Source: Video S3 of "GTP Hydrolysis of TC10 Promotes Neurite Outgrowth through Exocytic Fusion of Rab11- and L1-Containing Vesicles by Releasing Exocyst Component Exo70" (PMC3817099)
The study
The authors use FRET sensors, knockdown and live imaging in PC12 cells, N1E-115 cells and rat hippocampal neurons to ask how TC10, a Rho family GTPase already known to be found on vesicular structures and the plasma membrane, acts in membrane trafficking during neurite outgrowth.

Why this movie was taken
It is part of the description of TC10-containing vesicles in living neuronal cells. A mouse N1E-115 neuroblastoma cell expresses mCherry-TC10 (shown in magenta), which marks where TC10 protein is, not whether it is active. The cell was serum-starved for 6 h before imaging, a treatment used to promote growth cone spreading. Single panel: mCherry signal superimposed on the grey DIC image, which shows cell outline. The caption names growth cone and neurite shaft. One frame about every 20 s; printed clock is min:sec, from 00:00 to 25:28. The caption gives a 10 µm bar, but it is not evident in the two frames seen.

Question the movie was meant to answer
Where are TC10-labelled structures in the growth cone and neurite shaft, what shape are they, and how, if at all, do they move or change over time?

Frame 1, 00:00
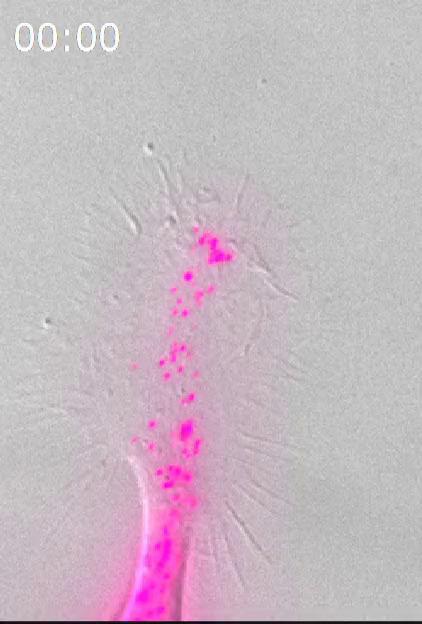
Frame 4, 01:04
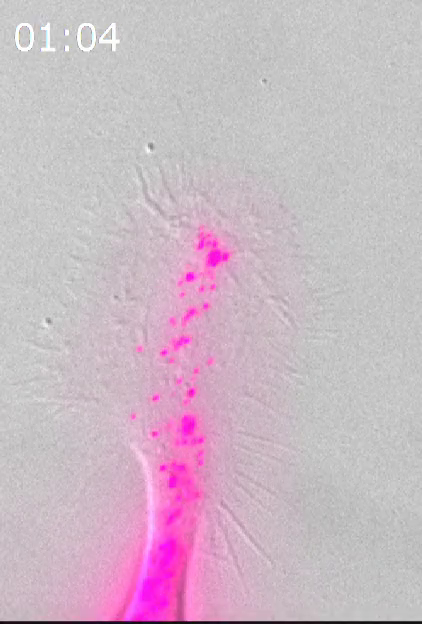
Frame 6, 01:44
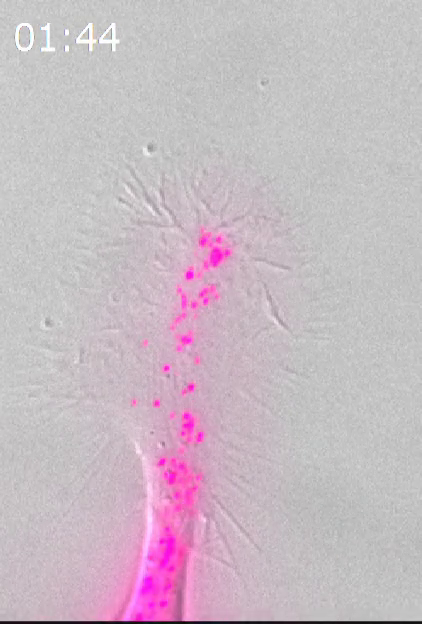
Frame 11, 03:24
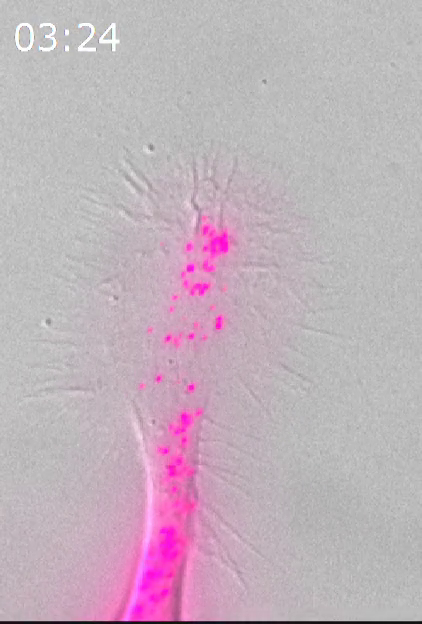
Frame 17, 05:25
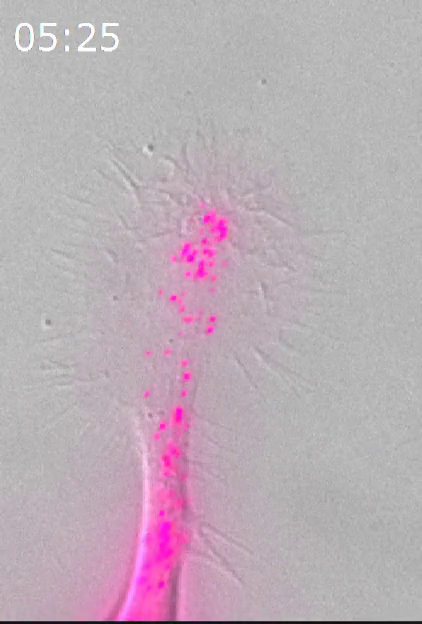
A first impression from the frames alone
The TC10 front moves tipward through the whole movie although single vesicles go both ways and the edge repeatedly remodels. Seen: the foremost bright TC10 puncta are farther tipward in most successive sampled periods, through ruffling, ruffle collapse, neck formation and turning. The outer margin changes little early on, so the gap between TC10 front and edge shrinks. Individual vesicles meanwhile pause, reverse and return. Known: entry of microtubules and organelles into the periphery (engorgement) precedes consolidation. Inference: the front probably reports steady advance of the microtubule-rich central domain, which would set the pace of elongation more evenly than the actin edge. Biased vesicle transport alone is an alternative.

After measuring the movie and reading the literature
Vesicle cloud and growth cone edge advance together
In the one lengthening nerve-like cell filmed, the cloud of TC10 vesicles in its tip drifts forward in a stop-and-go way at about the same average speed as the outer edge, much as growth cone organelles are already known to do.

The first reader saw the foremost TC10 vesicles move tipward throughout the movie while the edge at first changed little, and proposed an evenly advancing microtubule-rich central domain that sets the pace. The advance is real in this one cell. The contrast with the edge is not.

Two missing tests come first. No movie carries a microtubule, actin or mitochondrial label, so what carries the vesicles cannot be tested. And the test of moment-to-moment coupling between vesicles and edge came out contradictory: positive against a membrane-haze edge, negative against an independent DIC edge. Vesicle glow may contaminate the first; detection noise affects the second. I therefore withdraw any claim that they speed up and slow down together.

Debris stays fixed within about two pixels. The front advances about 1 um/min whichever threshold is used, while vesicles also step backward, as the authors report. The margin makes 0.94 (haze) or 1.06 um/min (DIC) overall, and 0.83 or 1.01 in the first ten minutes. The gap drifts slightly down against one edge and slightly up against the other, so no shrinkage is established. The front is uneven: it nearly stops between frames 38 and 47, then surges.

The spot pattern itself moves forward. In 12 of 12 combinations of movie segment and distance behind the front, the best match five frames later lies ahead, with correlations above those of unrelated frames in the same cloud outline and of mirrored images. So existing vesicles are displaced; the cloud is not merely refilled. But the shift does not follow front speed, especially late on, and linked vesicles are slower than the front. Delivery or microtubule growth must contribute. The comparison with a still shaft is weak because of saturation.

Video S4 shows no consistent advance; front and edge trends agree in sign in 3 of 4 sectors. Video S1 has no vesicles.

The source paper reports location and two-way speeds; its figures show cone and vesicles further forward together, but I found no front or edge plot there, nor in Figures 7-9 or the Discussion. Organelles advancing with the central domain at the speed of the growth cone are known in Drosophila, and bulk forward flow in chick and Aplysia. What remains is one N1E-115 cell in which a shuttling vesicle pool shows the same slow drift: modest interest, mechanism open.

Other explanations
1) Protrusion, then filling by microtubule assembly and transport (classic engorgement): about 27%. For: the front stalls while the edge moves on, then surges; velocities are negatively correlated with the DIC edge; the front outpaces linked vesicles and, late on, the pattern. Against: existing spots are themselves displaced forward (12 of 12). It can coexist with translocation. Needs a microtubule label; not available.

2) Biased motor transport alone: about 7%. For: the paper gives 0.31 um/s outward and 0.22 um/s inward. Against: slow drift with preserved pattern. Faster imaging is needed.

3) Evenly advancing front that sets the pace (first reader): about 4%. Against: stalls and surges. For: the DIC edge is no steadier than the front (0.59 against 0.46-0.55) and does not co-vary positively with it; the DIC detector is noisy, so the comparison is undecided.

4) Artefact (stage drift, thresholds, bleaching): about 2%. Debris is fixed, all thresholds agree, mean magenta is 10.8-13.3.

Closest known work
Nearest: PMC3823856 (passages opened). In Drosophila neurons docked mitochondria in the growth cone C-domain advance at the same rate as the cone. Same: slow organelle advance with the cone. Differs: organism, docked mitochondria, tested in vitro and in vivo. It also describes protrusion-engorgement-consolidation, the main rival.

PMC5544698 (passages opened): chick sensory and Aplysia neurons; microtubules, phase-dense material and docked mitochondria move forward in bulk at a rate matching elongation. Differs: microtubules labelled, nocodazole tested, about 24 um/h against about 60 um/h here.

PMC11524947 and PMC6751374: abstracts only.

Left as new: one N1E-115 cell in which shuttling TC10 vesicles, rather than docked mitochondria, show the slow forward drift.

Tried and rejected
Withdrawn: the claim that front and edge velocities co-vary at zero lag. It holds only for the haze edge; the DIC edge gives negative correlations. The two edges agree in mean rate but only weakly in detrended detail (r=0.30).

Row-based DIC edge detection jumped between body and filopodia. No lead of front over edge is claimed: lag curves used the haze edge. Moving-envelope explanation of pattern drift: rejected by mirror control and by unrelated frames at least 25 frames apart aligned on the front. In one of 8 mirror-difference tests (lag 12, rear band) the peak lay at the search limit, so that value is not used. Immobile shaft: weakened by saturation and a failed lag-12 peak. Reversed tracking gave mirrored velocities, but slow tracks are selected. Neck position was not measured.

